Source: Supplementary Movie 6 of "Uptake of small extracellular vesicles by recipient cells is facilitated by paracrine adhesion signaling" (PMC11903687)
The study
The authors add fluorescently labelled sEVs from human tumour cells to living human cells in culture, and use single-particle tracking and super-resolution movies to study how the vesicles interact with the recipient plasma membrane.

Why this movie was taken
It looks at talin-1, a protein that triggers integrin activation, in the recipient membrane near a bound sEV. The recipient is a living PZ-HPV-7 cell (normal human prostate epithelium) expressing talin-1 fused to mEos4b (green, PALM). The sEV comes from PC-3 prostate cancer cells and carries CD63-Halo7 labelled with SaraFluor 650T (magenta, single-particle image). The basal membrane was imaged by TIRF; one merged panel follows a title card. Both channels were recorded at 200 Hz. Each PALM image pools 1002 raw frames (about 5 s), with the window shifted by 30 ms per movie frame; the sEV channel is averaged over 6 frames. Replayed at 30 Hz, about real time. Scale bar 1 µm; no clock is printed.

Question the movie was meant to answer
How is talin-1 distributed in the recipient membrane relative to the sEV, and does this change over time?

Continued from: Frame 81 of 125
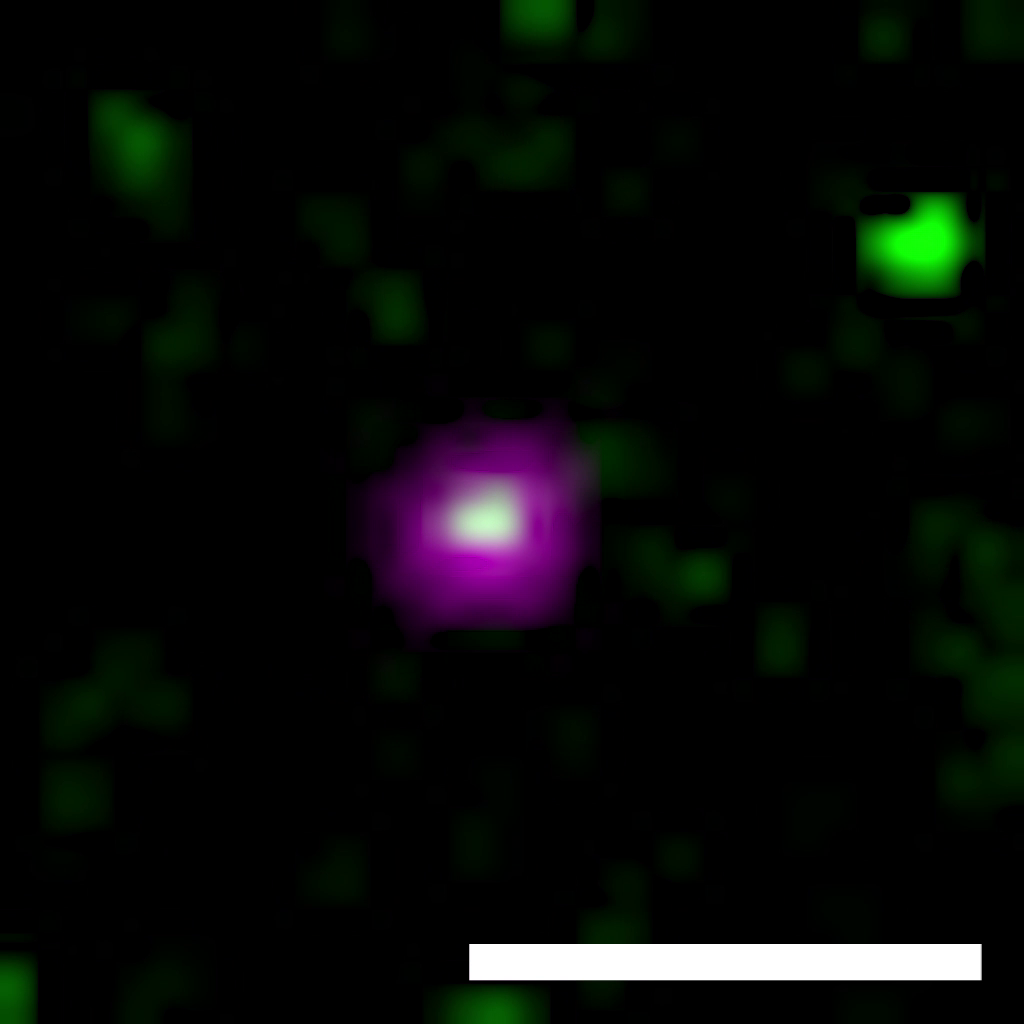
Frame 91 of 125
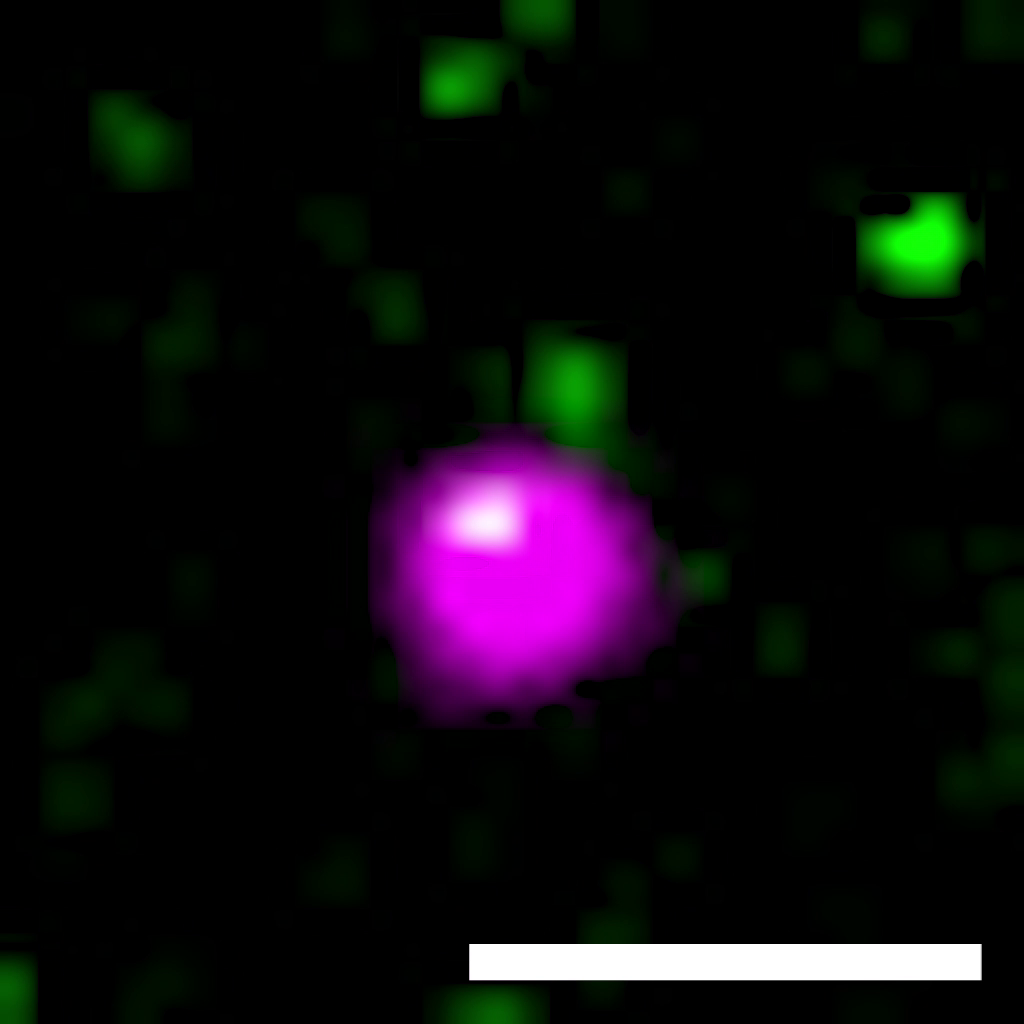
The recipient cell places talin-1 at a second membrane site close to the vesicle. The new spot builds up over about 150 ms and then holds steady, roughly 0.3 µm from the first talin spot and 0.3–0.37 µm from the vesicle's apparent centre. As before, this probably reflects one or a few talin molecules held still and localized repeatedly, perhaps on integrin tails, or newly photoconverted. It lies just outside most of the CD63 blur, too far away for a vesicle this small to touch directly. Another talin spot appears about 1 µm away within the last 60–90 ms, so such arrivals do not need a vesicle and chance remains a good explanation.

The vesicle stays held: its CD63 signal shifts, spreads, nearly vanishes, then rebounds within 90 ms, ending about 0.1 µm from the first talin spot. Averaged over its jitter, its centre now lies about 85 nm from its early average, on the other side of that spot. This could be slow movement of the vesicle with the membrane, or stage drift, since the talin localizations were fixed when recorded. The first talin spot is unchanged; its localizations are still far too young to leave the 5 s pool.

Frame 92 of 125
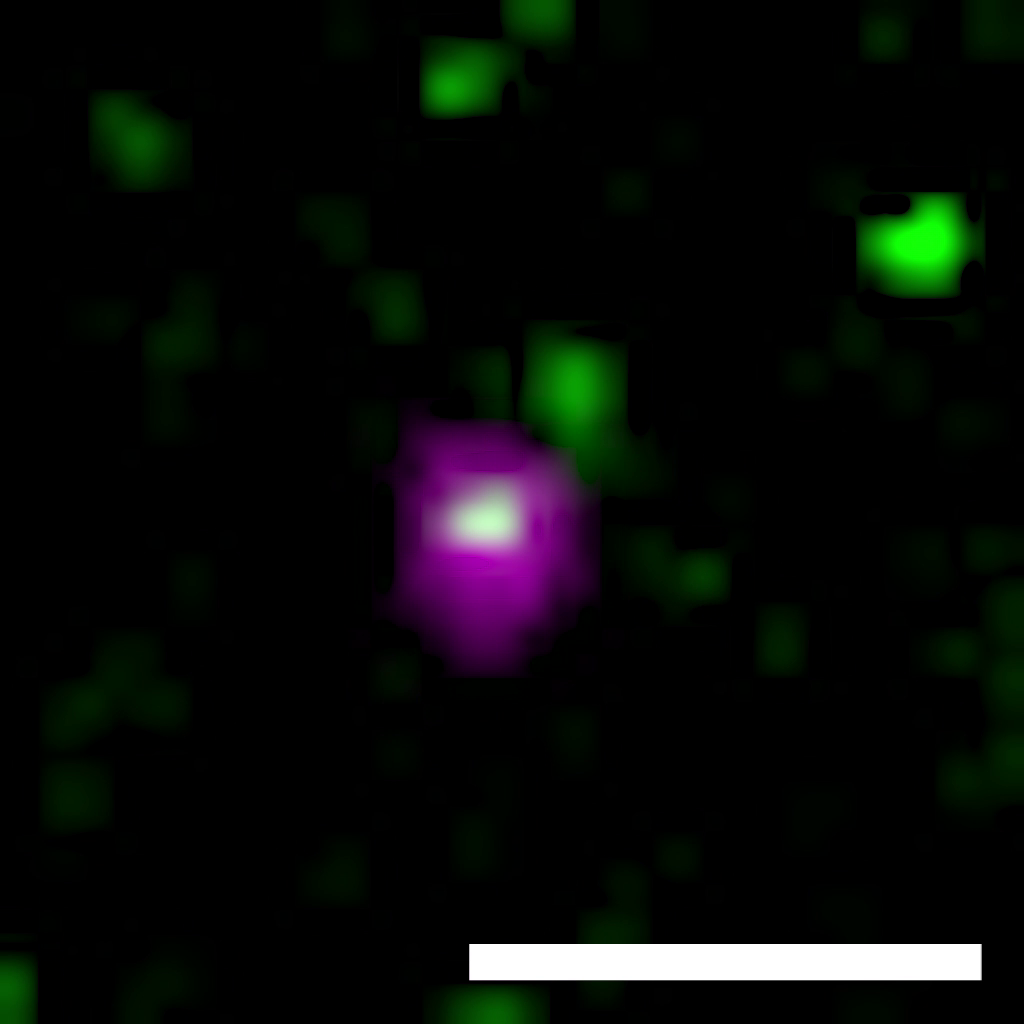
The vesicle stays at its site on the prostate cell, and its apparent centre moves back from about 0.1 µm to roughly 30 nm from the first talin-1 spot as its CD63 signal falls by more than half in 30 ms. Most of the lost signal lay on the side away from talin, so the shift could be a tethered vesicle swinging back, dyes on one side of it going dark, or extra light from a passing particle ending. Dim signal has also been seen about 0.1 µm from talin, so dimming does not always bring this return.

The recipient's two talin spots beside the vesicle keep their places and sizes. The second, now about 0.33 µm from the vesicle's centre, does not follow it, as expected for talin held at a separate membrane site. The faint talin exposed where CD63 retreated is probably unmasked, so there is no sign of new recruitment.

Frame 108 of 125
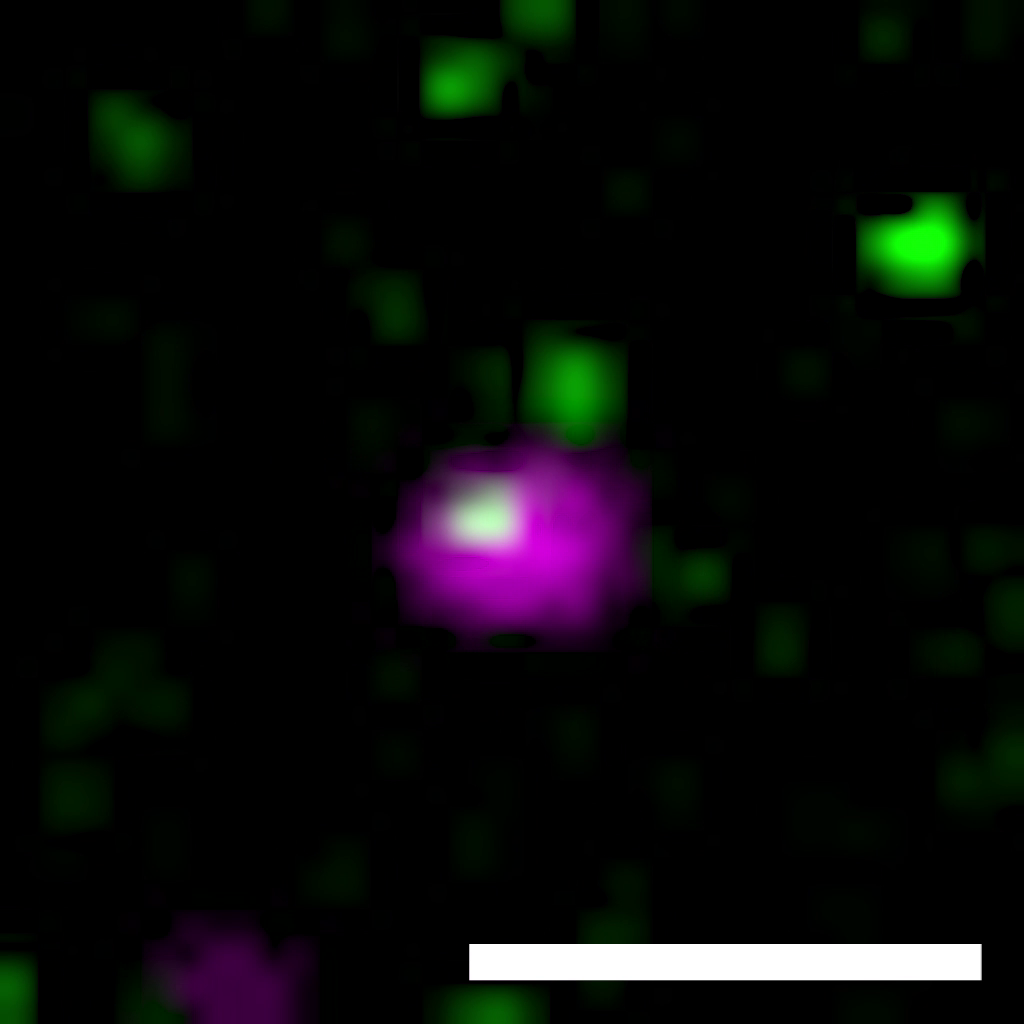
The vesicle stays held on the prostate cell for about another half second, and the recipient adds no clear talin-1 beneath it. The CD63 signal rises and falls almost every 30 ms, between a faint level and moderate peaks, but no longer reaches its earlier strength. Photobleaching of CD63 dyes or a slow rise of the vesicle or focus could explain that decline. Its apparent centre stays within roughly 0.1 µm of the first talin spot with no clear drift over this half second, as expected for a confined, flexibly attached vesicle. Its average position nevertheless remains about 70 nm from where it lay early on.

The second talin spot remains but loses a faint tail on its side facing the vesicle. Localizations leaving the pool are the oldest in it, so the tail probably came from earlier talin visits, separate from the recent arrival at that spot. Several weak patches elsewhere thin in the same way. Both talin spots beside the vesicle are still too young for this turnover to test.

A dim, compact CD63 source now appears about 1 µm from the vesicle, with only weak talin at its edge, already seen there before. It could be another sEV entering the evanescent field, but one sighting cannot show capture.

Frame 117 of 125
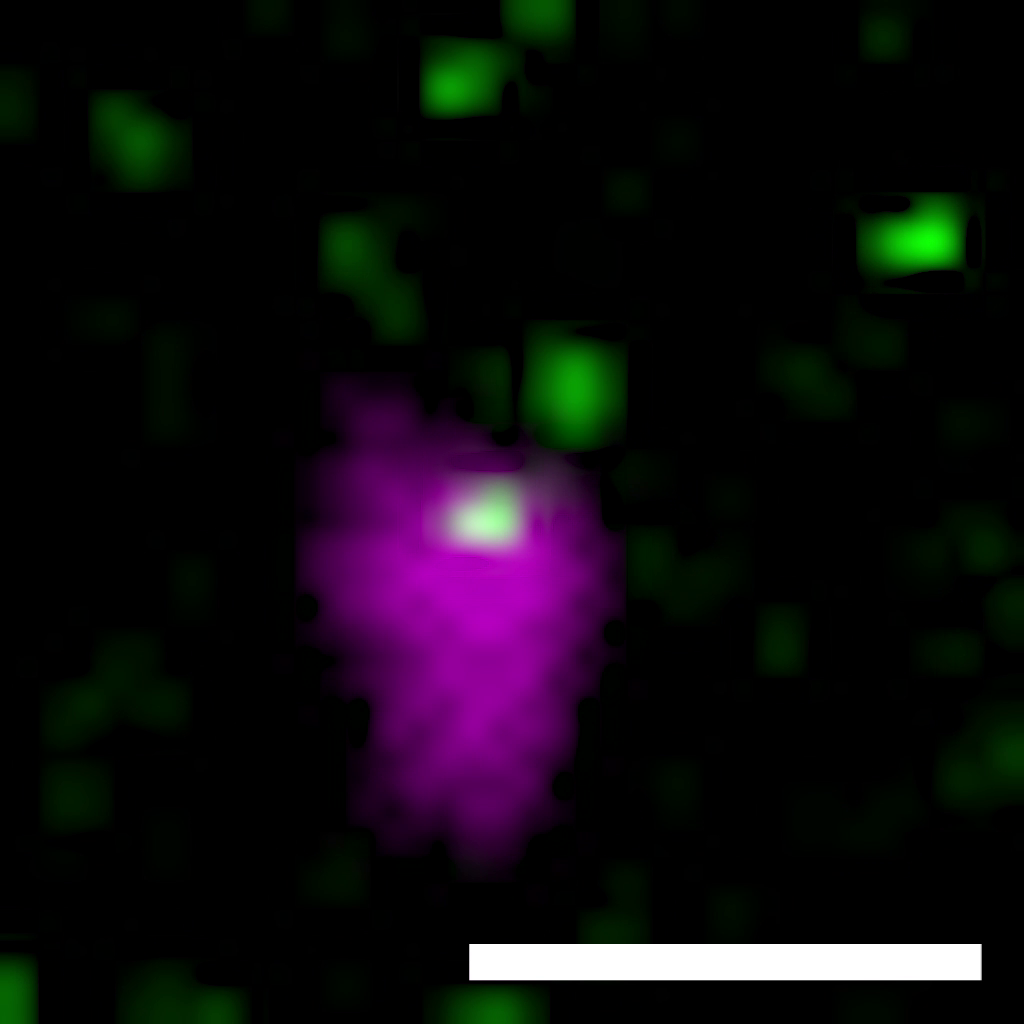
The vesicle stays held on the prostate cell, while a second particle may pass close to it again. The dim CD63 source about 1 µm away is gone within 30 ms, so it was not captured. The held vesicle almost vanishes in the same step, then recovers, as expected for blinking or height change. Over the frames after that its apparent centre mostly lies 0.1–0.13 µm to one side of the first talin-1 spot, within its earlier range.

A very faint source then appears about 0.9 µm away, and 60 ms later CD63 signal spreads to nearly 1 µm long, partly in that direction. As in the earlier possible passage, a tether alone hardly explains this, and a free sEV smeared during averaging fits better. Faint sources are common in this movie, though, so the link between the two is uncertain and capture is not shown.

Neither talin spot beside the vesicle moves or visibly grows. A new weak talin patch builds about 0.6 µm away, and the brightest distant cluster narrows as older localizations leave the pool, so talin turnover continues without any visible link to the vesicle.

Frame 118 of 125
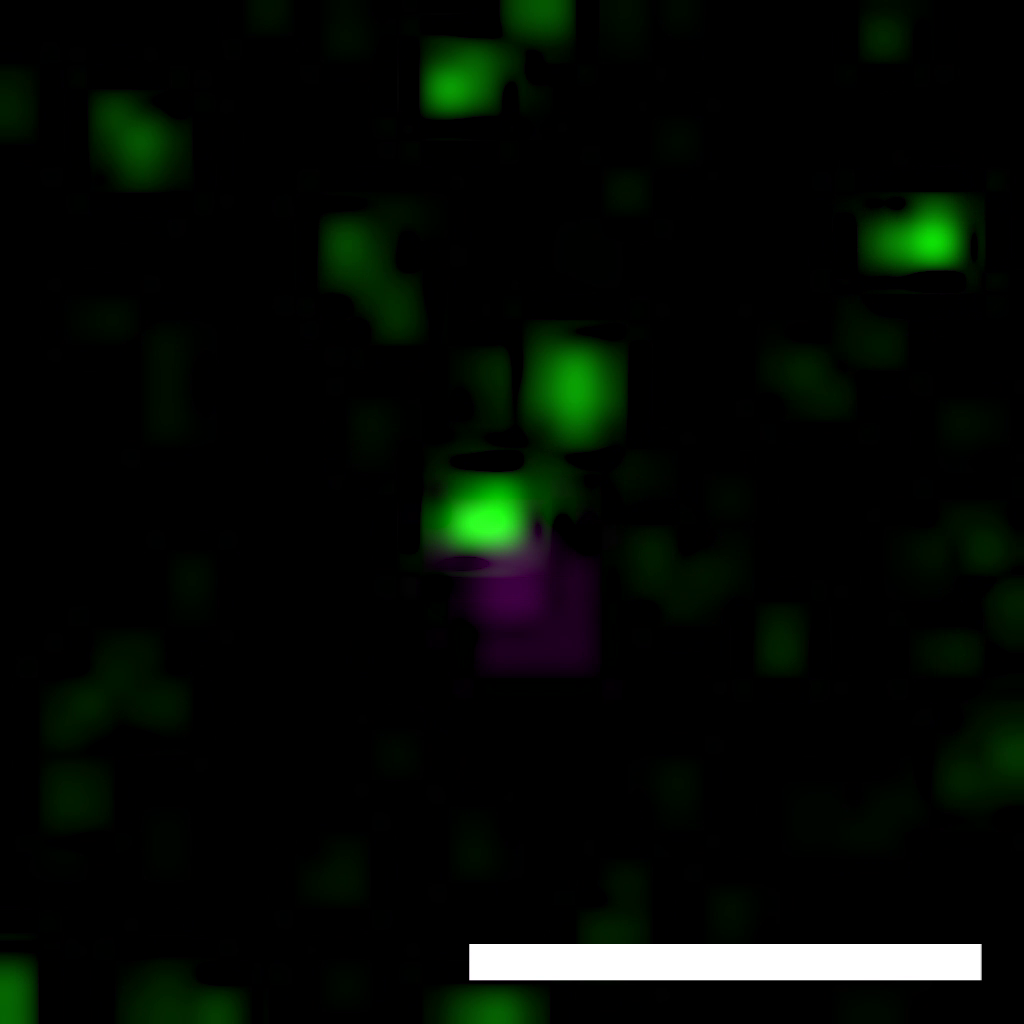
The second particle, if that is what stretched the CD63 signal, was not captured: the nearly 1 µm long signal collapses within 30 ms to a faint remnant, as expected for a free sEV leaving the evanescent field. The held vesicle must have dimmed in the same step, since little CD63 signal is left at its site. Similar near-losses have reversed, so dye blinking or a height change remains the likeliest cause. However, the remnant lies roughly 0.11–0.18 µm from the first talin-1 spot, near the edge of the vesicle's usual range. A signal this weak is poorly located, but the vesicle could have swung away or begun to detach, which only its return or continued absence can settle.

The recipient's first talin spot keeps its place and is simply unmasked, and the second is unchanged, though a 5 s pool would not reveal talin leaving within 30 ms. The brightest distant cluster, already shrinking, loses roughly another sixth of its displayed signal.

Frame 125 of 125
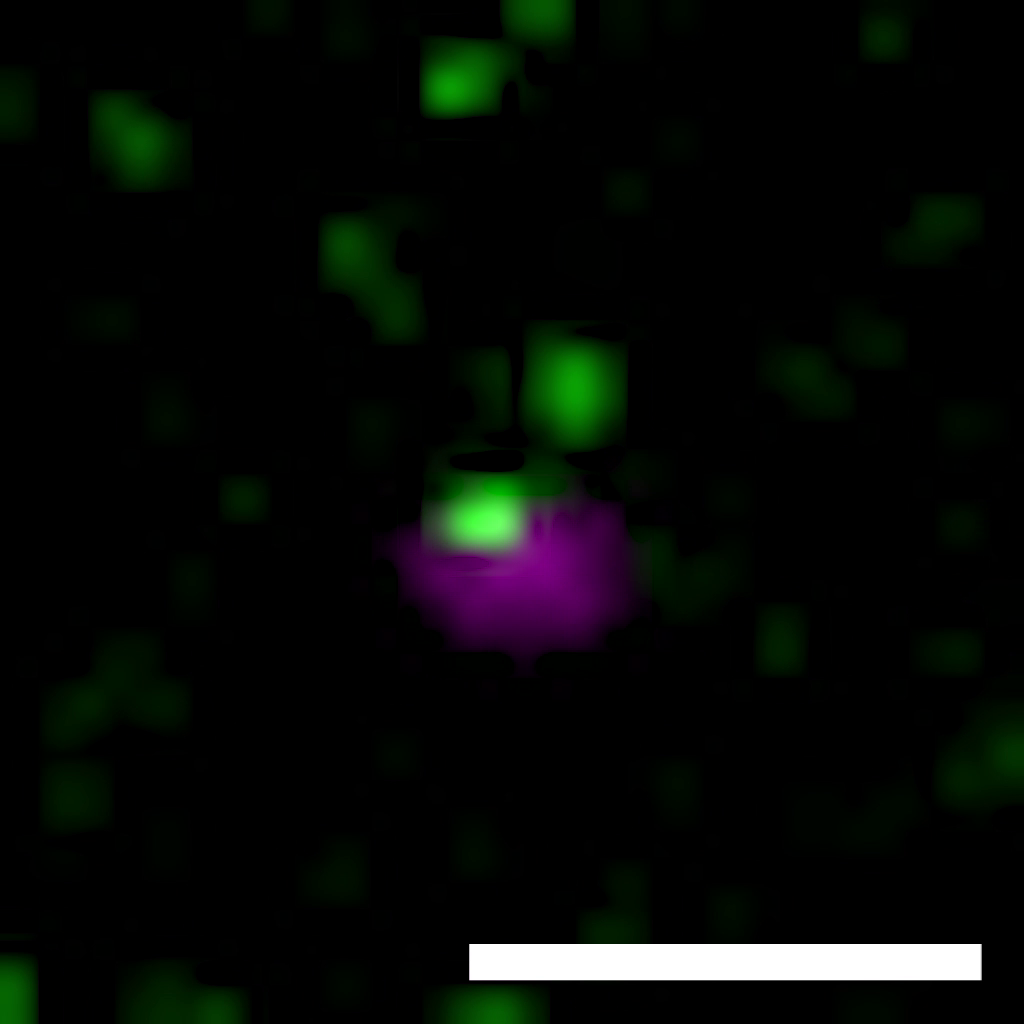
The vesicle is still on the prostate cell at the end of the movie, so the near-loss I left open was not detachment. Its CD63 signal recovers only partly, and its apparent centre first swings to roughly 0.22 µm from the first talin-1 spot, beyond its earlier range. It then dims, flares broadly within about 70 nm of talin, and ends about 0.11 µm away. The vesicle probably has a longer or more flexible attachment than the earlier jitter implied, although a passing particle could have added to the widest signals. Over these frames its average position is about 0.13 µm from where it lay early on, so slow movement or stage drift contributes too. Its signal is also far weaker than early on, through bleaching or a slow change in height or focus.

Neither talin spot beside the vesicle moves or clearly grows. About 1 µm away, the brightest talin cluster disappears, most of the remaining signal going within 60 ms and the main fade taking about 0.3 s, as old localizations leave the pool. One or a few talin molecules could account for it, but its saturated start hides how long it was recorded.

Overall, the recipient's talin goes from almost absent to two small spots within about 0.4 µm of the vesicle. This fits local integrin engagement, but arrivals elsewhere keep chance possible, and neither residence time nor integrin activation is shown.

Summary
Talin-1 opens at the membrane, binds integrin β tails, activates the integrins and links them to actin. Its accumulation beside an sEV could therefore mark recipient integrins engaged by the vesicle. Times here count from the start of the movie, including the title card.

At about 0.9 s the vesicle is already on the prostate cell, with almost no talin beneath it, while compact talin clusters lie elsewhere. Over the next 0.2 s a talin spot builds up within the CD63 signal, about 0.1 µm from the vesicle's apparent centre, and it stays in the pooled image to the end. By 2.9 s a second spot has built up in about 0.15 s, 0.3 µm from the first.

The vesicle jitters by about 0.1 µm from frame to frame, with a late excursion to about 0.22 µm, and its average position shifts by roughly 0.1 µm over the movie. Its CD63 signal repeatedly dims and recovers while its typical level falls to less than half. Three strong distant talin clusters fade out, ending at about 1.5, 2.5 and 4.0 s. At 4.2 s the vesicle is still held.

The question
Partly answered. The recipient's talin-1 is sparse and spotty, and it does change over time near the vesicle: almost absent at frame 26, one spot within the CD63 signal in frames 27–33 (clear in frames 54 and 68), and a second just outside it in frames 81–85, both still present at frame 125. Faint talin beside the first spot at the end may be new or merely unmasked.

Both spots gain signal for only 0.15–0.2 s and then none that is clear, so each shows a brief detection, and the 5 s pool keeps it visible whether or not talin remains. The alignment with the CD63 channel is not stated. In laminin movies made with the same pooling, the vesicle image was matched to the middle of the pool (PMC12042775). If so here, newly added talin was recorded about 2.5 s after the vesicle image shown with it: the first spot late in the movie, with the vesicle still roughly 0.1 µm away, and the second after its end. CD63 changes should therefore not be matched to talin changes frame by frame. With one vesicle, and similar spots arriving elsewhere, specific recruitment and integrin activation are not shown.

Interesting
Some talin clusters may be single molecules detected repeatedly. The three distant clusters fade over about 0.3–0.6 s as old localizations leave the pool, but saturated display hides the start, so these are minimum recording times. Individual mEos3.2 molecules, a close relative of this tag, can blink over seconds and create apparent clusters (PMC7536177). I am moderately confident. Raw localization times, or counting against known mEos4b blinking, would test this; single-molecule tracking with a stable dye would give residence times.

The vesicle appears confined while creeping slowly. Its jitter shows little memory from one 30 ms step to the next, so localization error or faster motion may explain much of it. The shift across the first talin spot could be vesicle or membrane movement, or stage drift. Separate CD63 flickers also become rarer as the held vesicle fades, which suggests a focus or illumination change besides bleaching. I am moderately confident in confinement, less in its cause. Compare with glass-fixed sEVs, then block integrins or laminin: PC-3 sEVs bind laminin through their own integrins, without help from talin-1 inside the vesicle (PMC12042775).

Other CD63 signals come and go without capture. They appear in about a quarter of frames, most clearly at 33, 47, 63 and 108, usually for a single 30 ms step, suggesting that most encounters do not lead to binding. Whether the stretched signals at frames 80 and 117 are such passages is uncertain. Confidence is low, since noise could mimic the faint ones. Unaveraged 200 Hz tracks, vesicle-free controls and two-colour sEVs would test it.

